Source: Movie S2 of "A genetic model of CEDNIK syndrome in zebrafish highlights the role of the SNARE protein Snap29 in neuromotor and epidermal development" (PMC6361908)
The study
The authors examine zebrafish carrying mutations in snap29, the gene whose human counterpart is mutated in CEDNIK, a rare inherited syndrome affecting the nervous system and skin. Snap29 takes part in membrane fusion inside cells. They compare mutant and wild type (AB strain) larvae.

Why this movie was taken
It is part of a touch-evoked escape response assay, used to evaluate neuromuscular activity. The file order indicates that this is the representative homozygous snap29 K164* larva (premature stop codon, predicted truncated protein lacking the second SNARE domain); Movie S1 is the wild type counterpart. The larva is 6 days post fertilization. The tail is stimulated with a plastic pipette tip, the dark out-of-focus object entering the field. Single panel, greyscale view through a stereomicroscope, no fluorescent marker. The methods state that larvae were recorded for 1 minute; frame interval and scale are not given, and many frames in the file are repeats.

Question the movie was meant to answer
How does this larva behave when its tail is touched, and how many touches are given before any escape?

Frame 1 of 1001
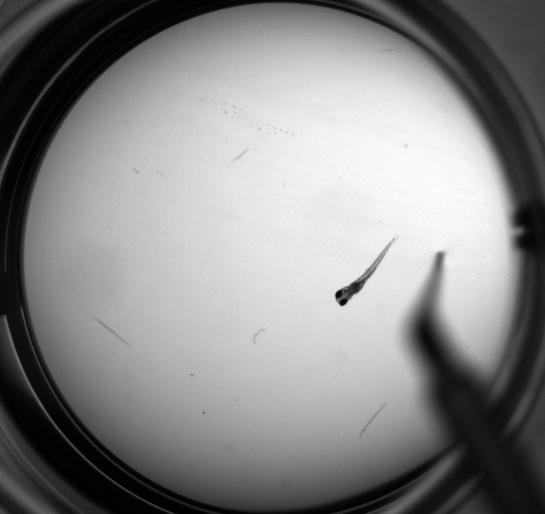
The larva carries the parts of a touch-to-movement circuit, and this frame catches it before contact. At 6 days, touch on the tail is normally picked up by sensory endings in the skin, from Rohon-Beard and dorsal root ganglion neurons. Their signal passes through spinal interneurons and up to hindbrain reticulospinal cells, including the Mauthner pair. Motor neurons then release acetylcholine onto axial muscle. In wild type larvae this typically gives a fast body bend and a burst of swimming within a fraction of a second.

Every chemical synapse in that chain depends on vesicle fusion, although some contacts of the escape circuit, such as those of Mauthner axons onto spinal CoLo interneurons, are electrical [PMC8081524]. Snap29 belongs to the SNARE family that drives or regulates fusion, with known roles in membrane trafficking and autophagy. The K164* protein should lack its second SNARE domain, so a weak response could arise in skin, sensory neurons, central synapses, neuromuscular junction or muscle; behaviour alone cannot say which.

For now the larva appears to be at rest and upright, with both pigmented eyes visible from above and the trunk and tail held nearly straight, with no escape bend. The pipette tip is still clear of the tail, so no touch is seen yet. One frame cannot exclude slow drifting, nor show whether the larva can swim.

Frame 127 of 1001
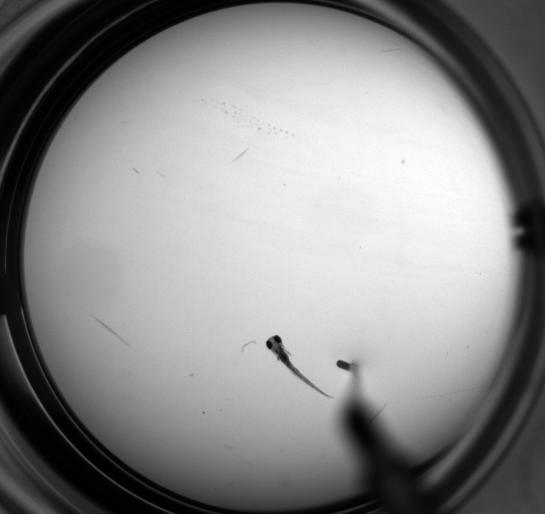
The larva does not swim at its first two visible tail contacts, and makes its first self-powered escape only at the third. The tip comes against the side of the tail and swings the body by about 25 degrees, then does so again by about 30 degrees. Each time the head stays nearly in place and the body keeps the new angle afterwards, which fits passive pushing rather than muscle contraction. With the pipette over its trunk a third time, the larva turns right by roughly 120 degrees, away from the tip's side, and travels nearly one body length with its body strongly curved. The tip moves less than half as far and stays a body length behind, so axial muscle, not the pipette, drives this move.

Sensory-to-muscle transmission therefore works, and the early misses point to a high or variable threshold, or to contacts too weak to recruit the escape circuit. After a smaller right turn the larva stays near that spot. Further contacts press a curve into its tail and swing its body one way and then the other without a swim, so the first escape is not followed by steady responsiveness.

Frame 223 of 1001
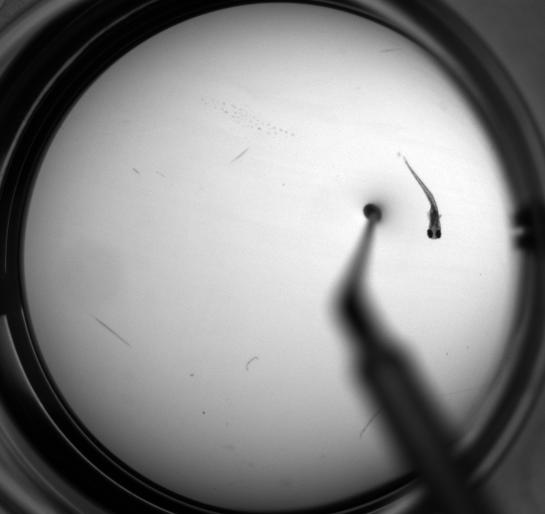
The larva now swims away from touch under its own power in a series of short escapes, showing that touch repeatedly drives axial muscle. The tip first presses on and beside its tail several times, bending it, while the head stays put. The larva then darts just over a body length, straightening as it goes, and the tip does not follow. It holds still until the tip returns beside its tail. Its tail wraps round the tip, and it moves on about half a body length while the pipette stays where it was, so this too is active. Another touch brings a move of about two-thirds of a body length. Finally, with the tip against its trunk, it swings round by about 110 degrees and gains over a body length, ending well turned back on its course.

Each move is preceded by a hold of several frames with the tip at the skin, so the limit may be a high response threshold or contact that firms up late; habituation is less likely because the later moves are no weaker. All four escapes turn to the larva's right although the tip mostly lies on its right side. In other larvae touch normally evokes turning away from the stimulated side [PMC4904276], so a right-turn bias may be overriding escape direction.

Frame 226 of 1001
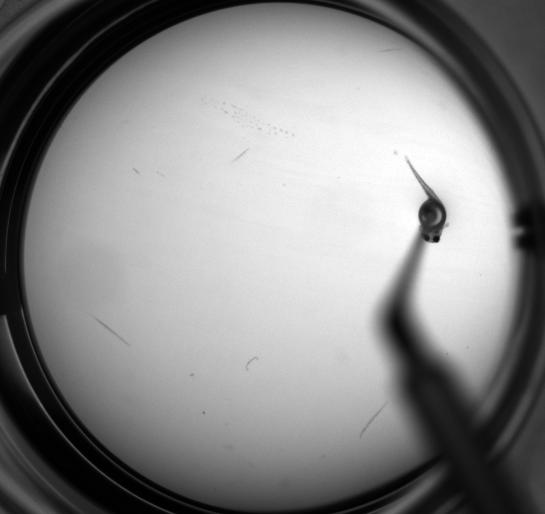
The larva shows no visible escape as the tip comes over its anterior trunk, just behind the eyes. Its head moves only slightly and keeps facing the same way, the tail still trails back at much the same angle, and there is no C-shaped bend. The small offset of the trunk beside the tip could be a passive nudge. The rim of the tip is now fairly sharp, so it is probably near the larva's depth, but a view from above cannot prove contact.

If it is touching, this is not the tail stimulus the assay calls for: skin here would engage more anterior sensory endings, and pressure could also pin the body. The larva's earlier hops make total motor failure unlikely, so a high threshold, habituation or a refractory pause after the last turn remain possible. This is effectively one new moment, possibly caught before any reaction, so it cannot yet be scored as a failed response.

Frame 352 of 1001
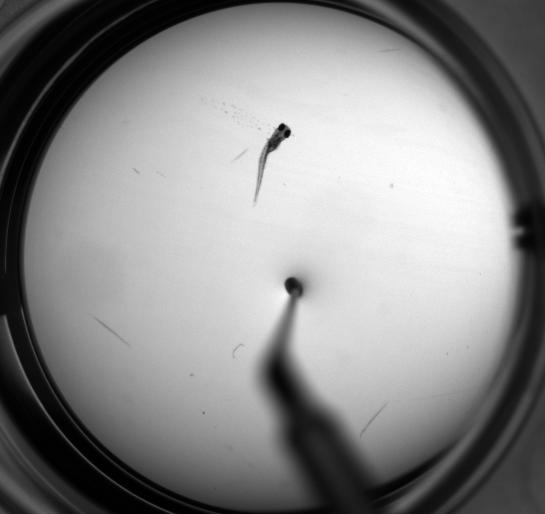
The larva now makes its clearest escape so far, after several smaller responses. It first leaves the tip by nearly half a body length, its tail curled beside the pipette, then makes weak tail curls that carry it hardly at all while the tip stays alongside. With the tip at its tail again it turns right by about 70 degrees and advances some four-fifths of a body length. It travels roughly three times as far as the tip moves, so muscle does most of the work although its tail ends up under the shaft. After another small right turn, the tip comes to lie across its tail. The larva holds still for several frames, then shoots nearly one and a half body lengths between one image and the next, veering right by about 65 degrees and leaving the tip behind.

That last move is too quick to be a chain of bouts, so axial muscle can deliver a long, fast escape, and its start under the tip makes touch the likely trigger. Steadily deepening habituation now looks less likely. The weak tail curls just before suggest that the same circuit gives small or large outputs, so a high or variable threshold, perhaps reached by summing repeated touches, fits better. The touch over the trunk was not followed by lasting immobility.

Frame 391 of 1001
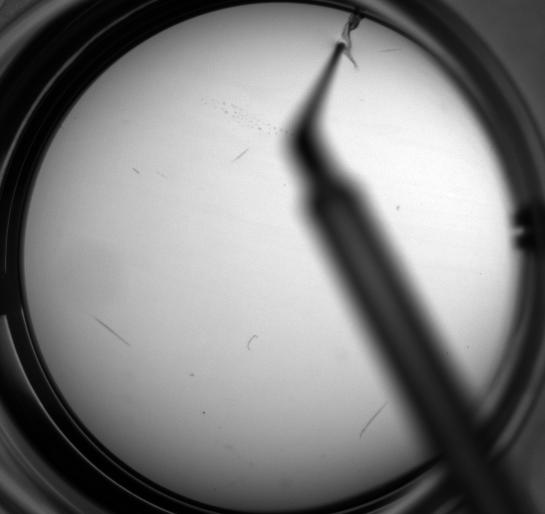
The larva makes another short escape after what looks like a single approach, then reaches the dish wall. It stays still while the tip enters and comes beside its tail, so the approaching object alone did not visibly trigger swimming; contact probably did, through tail sensory neurons. It next appears about one body length further on, tail curved and already clear of the retreating tip. While the tip is lifted away, it advances nearly another half body length. That part cannot be a push, so spinal circuits and axial muscle keep propelling it briefly after the stimulus ends, or start a second bout.

This answer to one approach weakens the idea that touches must sum; a threshold that varies between trials remains possible. The larva then turns near the wall and advances a little, tail bent. As the tip returns, its trunk and tail kink around it with the head at the rim, so active bending and compression cannot be separated, and weak displacement here would not show a motor deficit.

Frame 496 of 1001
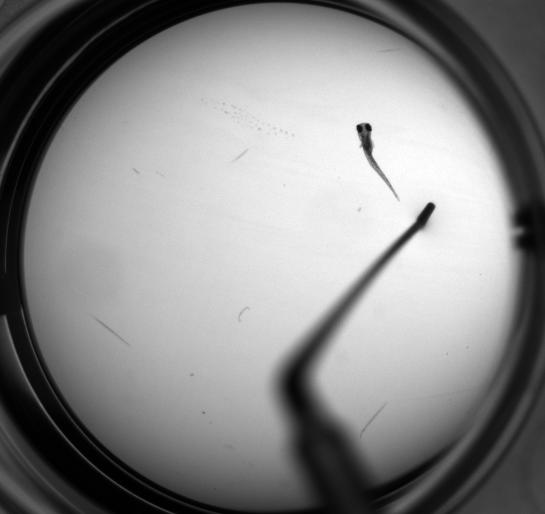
The larva slips along the dish wall and later bursts back into open water, showing that its axial muscle was not exhausted by the earlier touches. The kinked posture at the wall goes within a frame or two: the body is soon nearly straight, with the head against the rim, so the kink was a reversible bend or compression. When the tip crosses the tail again, the larva turns right and darts about a body length along the rim, so touch still drives a swim here. It then rests there as the tip returns, and is lost from view against the dark edge, so any responses there cannot be scored.

A dark form that is probably its head later shows at the rim more than two body lengths further on, so it had kept moving while hidden. From there it leaves the wall, its head and trunk blurred and strongly curved, and in the next image lies over a body length further on, having veered right by more than 50 degrees. The tip stays at the wall throughout, so it did not sweep the larva out; one-sided contraction followed by swimming did. Contact just before is plausible but hidden. Its upright posture suggests balance is still working, without testing the escape threshold.

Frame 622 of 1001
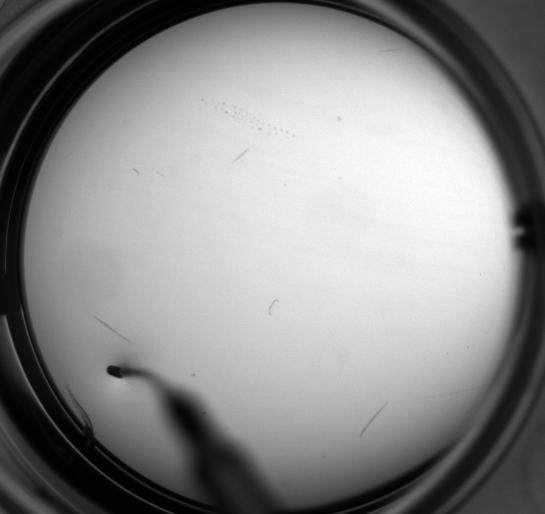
The larva now swims away repeatedly, covering its longest path so far, so its spinal circuits and axial muscle can support serial bouts without obvious fatigue. From open water it holds still while the pipette lies across its tail, then swings its head left and advances about a body length, leaving the tip behind. It goes on to the wall, head against the rim, and stays there while the tip crosses its tail again. From there it keeps one direction around the wall, usually gaining about one body length at a time as the tip follows, and ends with its head against the rim and its tail clear of the tip.

Most of these advances follow the same sequence: the tip lies over the tail or trunk for several frames without effect, then the larva is suddenly ahead. Tail and trunk touch therefore probably renews the drive, but only after a delay, or once contact becomes firm. That again fits a variable threshold rather than a failing muscle. The curved wall and the pipette on its open side could steer it; wall preference is another possibility. A steadily rising threshold or inherently weak bouts now look less convincing.

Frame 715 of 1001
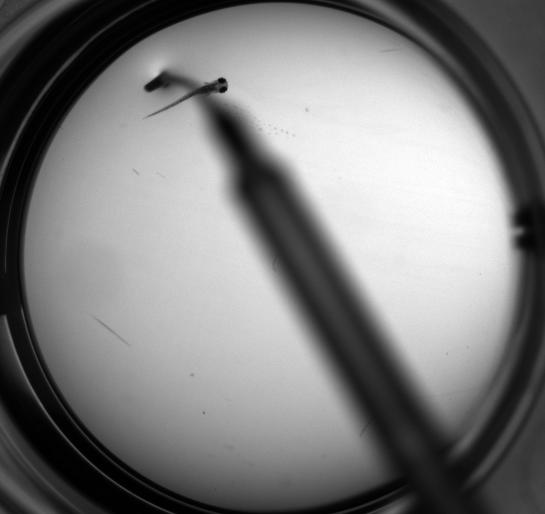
The larva reverses its course and swims clear of the wall, so its circuits still produce turning and forward swimming late in the series. It is lost against the rim as the tip reaches it, then its head shows again only about half a body length from there, already facing almost opposite; the turn itself is unseen. It next swims up along the rim and out, gaining two body lengths or more in several steps while the tip is still well short of its tail. No contact is visible in this stretch, so a spontaneous series, a delayed answer to the earlier touch, or moving water fits.

When the pipette then lies across its trunk, the larva stays nearly still for about a dozen frames apart from one tail flick. It then bends sharply round the tip, its tail blurred, and in the next image lies nearly a body length ahead while the tip has not moved. The sequence repeats with the pipette over its head and front trunk: a hold, then a right turn of about 60 degrees and some three-quarters of a body length, again with the tip in place. Active contraction, not carrying, drives both. The pauses fit a variable threshold or contact that became firm late. The reversal makes wall-following a weaker explanation for its earlier path.

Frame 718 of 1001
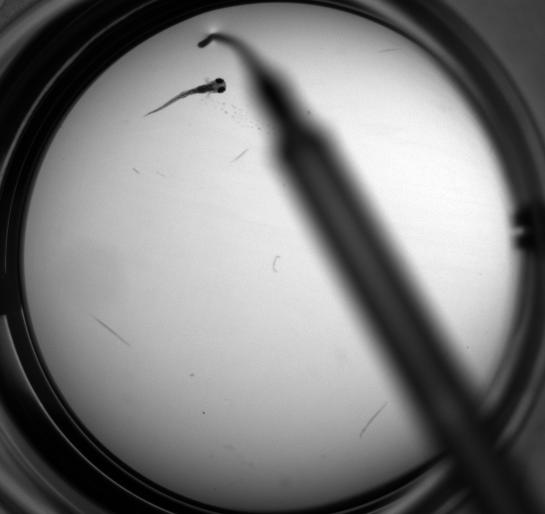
The larva stays where it was while the pipette sweeps off its trunk and past its head, so neither an escape nor dragging occurs here. Its head and tail tip are almost unmoved and the tail keeps only a gentle curve, with no C-shaped bend, so any drive to the axial muscle is too weak to displace it.

The shaft crossed without carrying the larva, so it was probably above the body at this moment. This agrees with the last note's reading that the larva swam by itself while the pipette lay over it. Small projections on both sides behind the head are probably pectoral fins held out. In other zebrafish larvae the fins are used in slow swimming [PMC3281131] and are tucked during fast swimming, so this fits rest or slow movement.

With the tip away from the tail, this is not a failed tail-touch trial. The larva also does not visibly respond to the moving object, in keeping with its earlier stillness during an approach.

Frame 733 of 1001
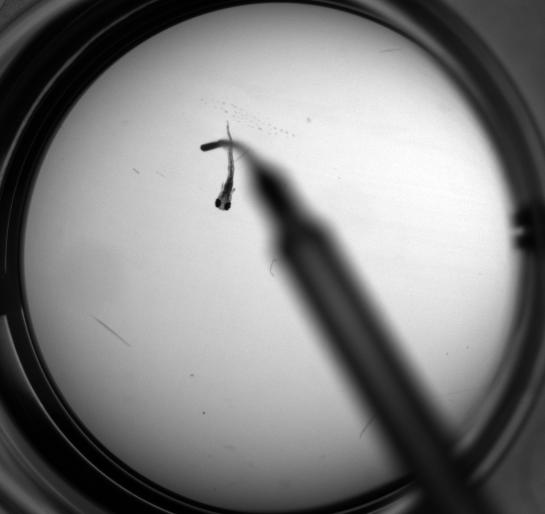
The larva swims under its own power here, and this is among the clearest evidence so far that its axial muscle drives the movement. It first turns by roughly 40 degrees and shifts about a third of a body length, then pauses. Next it swings round until it faces the dish centre, its tail hooked and blurred by fast motion while the tip hangs back behind it. It glides or swims on, ending over a body length from the pause, nearly straight. Spinal motor circuits are probably alternating left and right contractions, though single tail beats are not resolved.

What triggered it is uncertain: the tip lay near the tail beforehand, but contact is not visible, so unseen touch, water movement or a spontaneous bout all fit. The last note's lack of response to the moving pipette may therefore have been only a delay.

The tip then comes over the tail end and the larva stays still. That fits a refractory pause, a subthreshold touch, or a tip passing above without contact; a later reaction remains possible.

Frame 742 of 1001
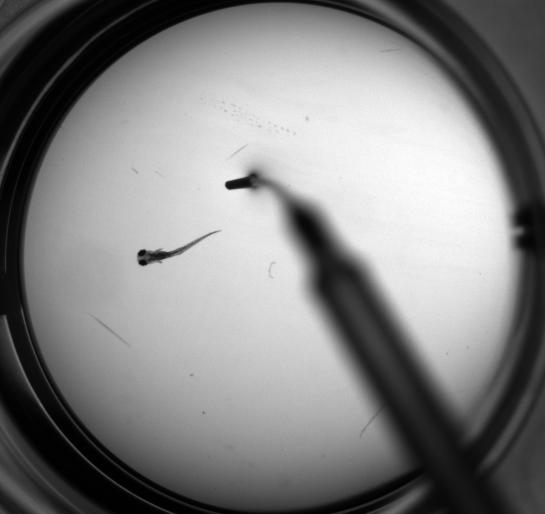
The larva now makes a self-powered turn and swim, one of its clearest responses to the pipette so far. It holds still while the tip lies over its tail end and then moves forward onto the trunk. It next appears turned through nearly a right angle, away from the shaft's side, with its tail strongly curved and blurred by fast motion. It ends more than a body length from where it started, its tail almost straight, and then hardly moves. The pipette barely shifts during this swim, so axial muscle contraction, not carrying, moves the larva.

Sensory neurons in the tail and trunk skin probably recruited hindbrain and spinal circuits, although contact is not visible and any initial C-bend falls between frames. The stillness in the last note was therefore not a lasting failure to respond. A threshold reached only as contact moved or grew firmer is plausible, as is a delayed response to the tail touch. The quick stop again fits a short bout.

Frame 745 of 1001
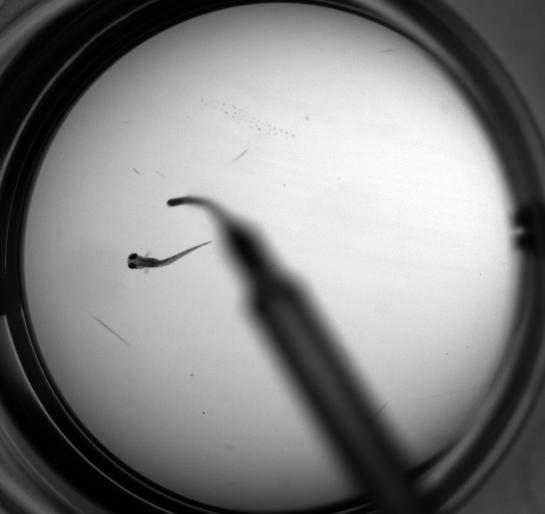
The larva finishes its bout by coasting to a stop. It slips forward only about a tenth of a body length, nearly all of it before the tip approaches again, then holds still with its heading unchanged and its tail gently curved. No new bend or tail beat is visible, so the drive to axial muscle has probably ended and leftover momentum, perhaps with slight water movement, accounts for the slide.

The pectoral fins change posture as it stops: they lay swept back along the trunk and now stand out on both sides. Fin motor neurons probably let them swing out as fast swimming ends, which may help brake or steady the body.

The pipette then comes in alongside, but its tip stays clear of the larva's flank. The larva's stillness is therefore not a failed touch response; as in earlier approaches, the moving object alone does not visibly trigger escape, although a refractory pause could also keep it quiet.

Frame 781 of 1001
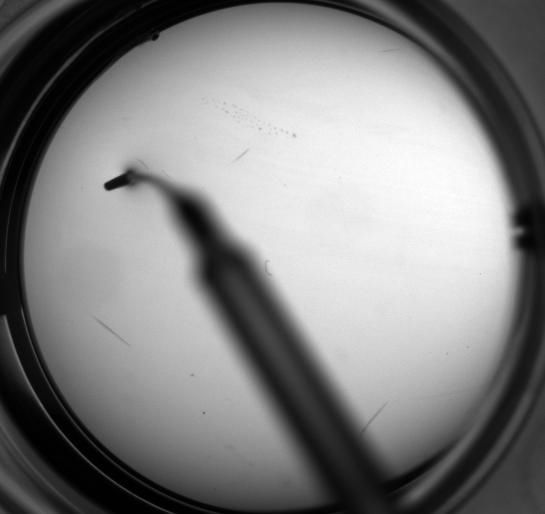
The larva answers three successive approaches with swimming, so its touch-to-movement pathway still recruits axial muscle readily this late in the series. It holds still while the pipette comes alongside its tail, and moves only once the tip lies over the tail and rear trunk. It next appears just over a body length away, turned nearly a quarter turn, while the tip has hardly moved, so carrying cannot explain it. The stillness in the last note was therefore not lasting unresponsiveness.

When the tip crosses its tail again the larva at first stays put, then advances less than half a body length. With the tip then at its tail end, it leaves open water; a small dark form newly at the rim, more than a body length ahead, is probably its head. Repeated tail input probably renews spinal drive, and a delay, variable threshold or firmer contact could explain the pauses. The first turn was toward the side the tip came from, but the initial bend is unseen, so Mauthner-type escape cannot be judged.

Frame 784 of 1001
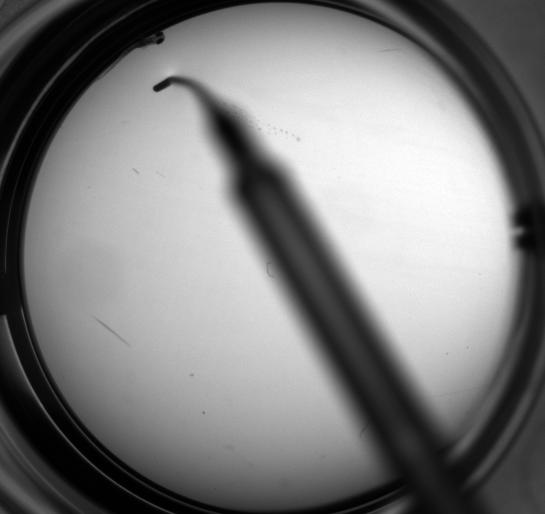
The larva has ended its last swim against the dish wall and now eases slightly out from the rim. Both eyes and part of the trunk come into view, with a thin line along the rim behind them that is probably the tail. This confirms the last note's guess that the dark form there was the head, so axial muscle did carry the larva from open water to the wall while the tip lagged behind.

The head shifts forward by only about a tenth of a body length or less, with no strong bend, while the tip approaches but stays roughly half a body length away. Contact therefore cannot explain the shift. A weak tail or pectoral fin movement, or water displaced by the pipette, could produce it, as could a small body roll that exposes the second eye. It should not be scored as a touch response, and the larva's lack of an escape here is no failed trial.

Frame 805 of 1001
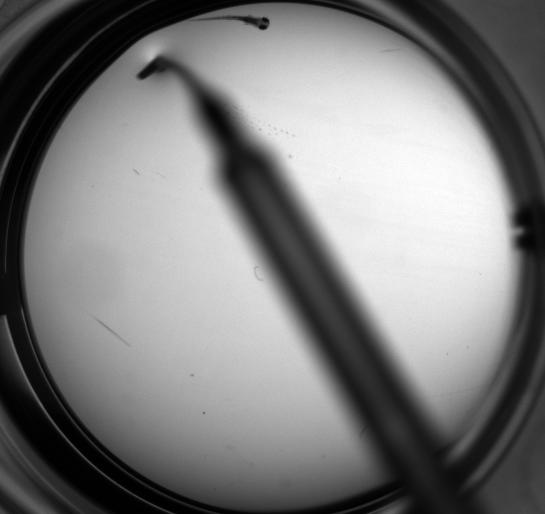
The larva answers this approach with a forward swim along the wall, so tail touch probably still recruits its spinal swimming circuits late in the series. It stays in place as the pipette nears, and even when the tip first reaches the rim over its tail. Only after the tip pushes closer to the wall does the larva appear nearly a body length ahead, tail trailing almost straight, with the tip left behind. Axial muscle contraction, not carrying, therefore best explains the move.

The larva then advances nearly another half body length while the tip withdraws, either still swimming or coasting on momentum.

The short hold, some four to six frames under the tip, fits contact that became firm only late, or a delay or threshold in the sensory-to-motor pathway. If the file spans the stated minute, that is a few tenths of a second, long for a touch reflex. The larva turns only modestly, roughly following the wall, and no C-bend is caught, so this could be forward swimming driven by spinal circuits or an escape whose first bend was missed.

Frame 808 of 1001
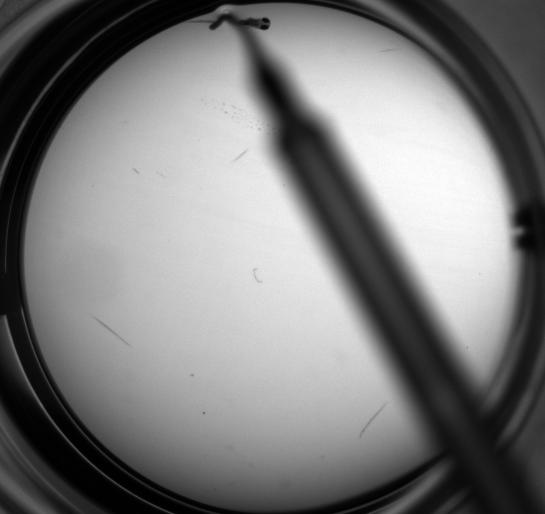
The larva has ended its swim and now holds still along the wall as the pipette returns over its tail and rear trunk. Its head keeps the same place and heading to within a few hundredths of a body length, the end of the tail still trails straight out behind the tip, and no C-bend appears. Drive to axial muscle is therefore absent or too weak to displace it. The stop also shows that the half body length gained as the tip withdrew ended quickly, as in its earlier short bouts.

The tip first arrives over the body and then edges closer to the wall, the same sequence that came just before the last swim. Contact is likely but unproven, because the tip hides the skin beneath it and distorts the water surface there. A refractory pause, a subthreshold touch or a delayed reaction all fit, and pinning against the rim could also hold the larva. This cannot yet be scored as a failed touch.

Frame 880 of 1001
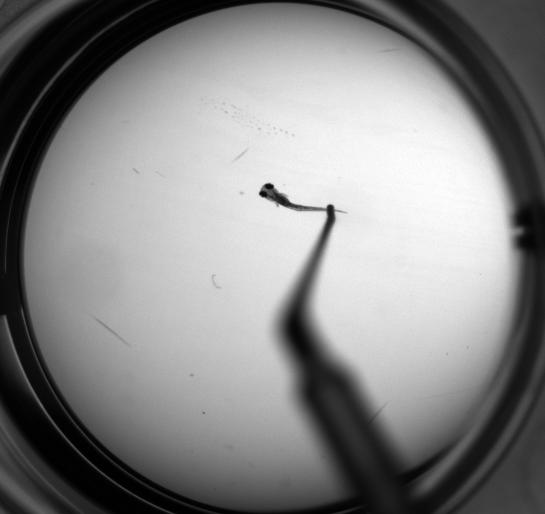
The larva keeps swimming around the wall and then out into open water, so its spinal circuits and axial muscle still sustain serial bouts late in the assay. It first holds its place as the tip slides about at its trunk and rim, then appears about two-thirds of a body length ahead, its tail curved. That ends the last note's pause without showing a failed response. Later its body hooks strongly beside the tip, and in the next image it is over a body length further along the wall while the tip has hardly moved, so contraction, not pushing, drives this move.

The larva then rests with the pipette near its head and trunk. It turns right by about 100 degrees off the wall and crosses more than two body lengths of open water, nearly one and a half of them between one image and the next, with the tip left at the wall. This is among its strongest swims so far, and touch at the wall is its likely trigger.

The tip now lies sharply focused over the rear tail, making tail contact plausible. The nearly straight tail and spread pectoral fins fit rest or slow movement; its response cannot yet be scored.

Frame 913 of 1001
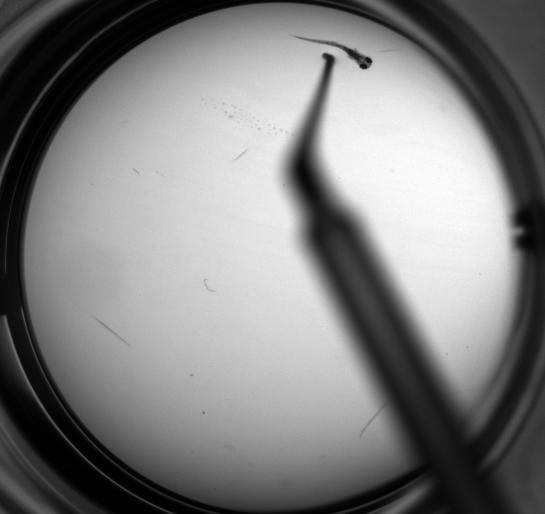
The larva answers the tail touch left open in the last note with one of its longest swims in open water. It holds still while the tip slides across its tail end, then appears about one and a half body lengths away, turned nearly a quarter turn, while the tip draws back the other way. Carrying is therefore ruled out, and tail sensory neurons probably recruited spinal circuits and axial muscle.

The larva slips on slightly and rests, still unresponsive to the tip coming alongside with a visible gap. As the tip crosses to where its tail lay, it turns by over 90 degrees and swims more than a body length, leaving the tip behind. Both turns go to its right, away from the side the pipette came from. This fits a directed escape, but the initial bends are unseen.

Axial muscle still shows no obvious fatigue. The larva now hardly moves, with the tip close to its trunk; contact is uncertain, so this pause is not yet a failed response.

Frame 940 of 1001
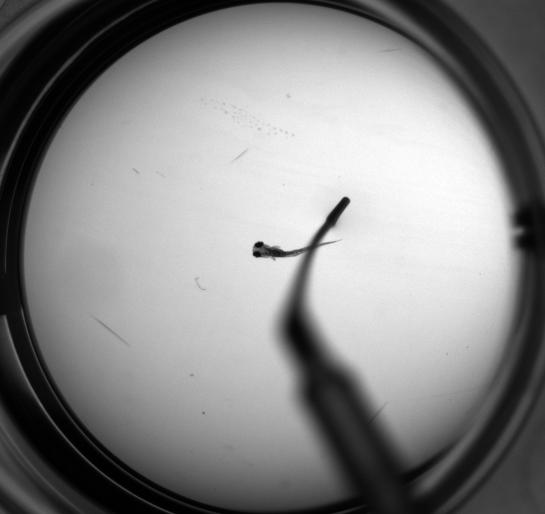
The larva leaves its pause and swims nearly three body lengths across open water, so the stillness in the last note was not a failed response. It first holds as the tip slides over its mid-body, then shifts only about a third of a body length. It next gains roughly two-thirds of a body length twice; before the first of these gains ends, its tail is bent and blurred. The largest move, over one body length with the tail hooked, takes it to the other side of the shaft as the pipette moves the opposite way, so axial muscle, not carrying, drives this move.

Tail and trunk sensory input probably started the series, but later bouts could be spontaneous or evoked by water movement. The larva turns right throughout, finally toward the pipette's side, which weakens the last note's directed-escape reading; a right-turn bias or continued drive to one side fits too.

It now slows, pectoral fins spread, with the shaft across its tail and contact unproven.

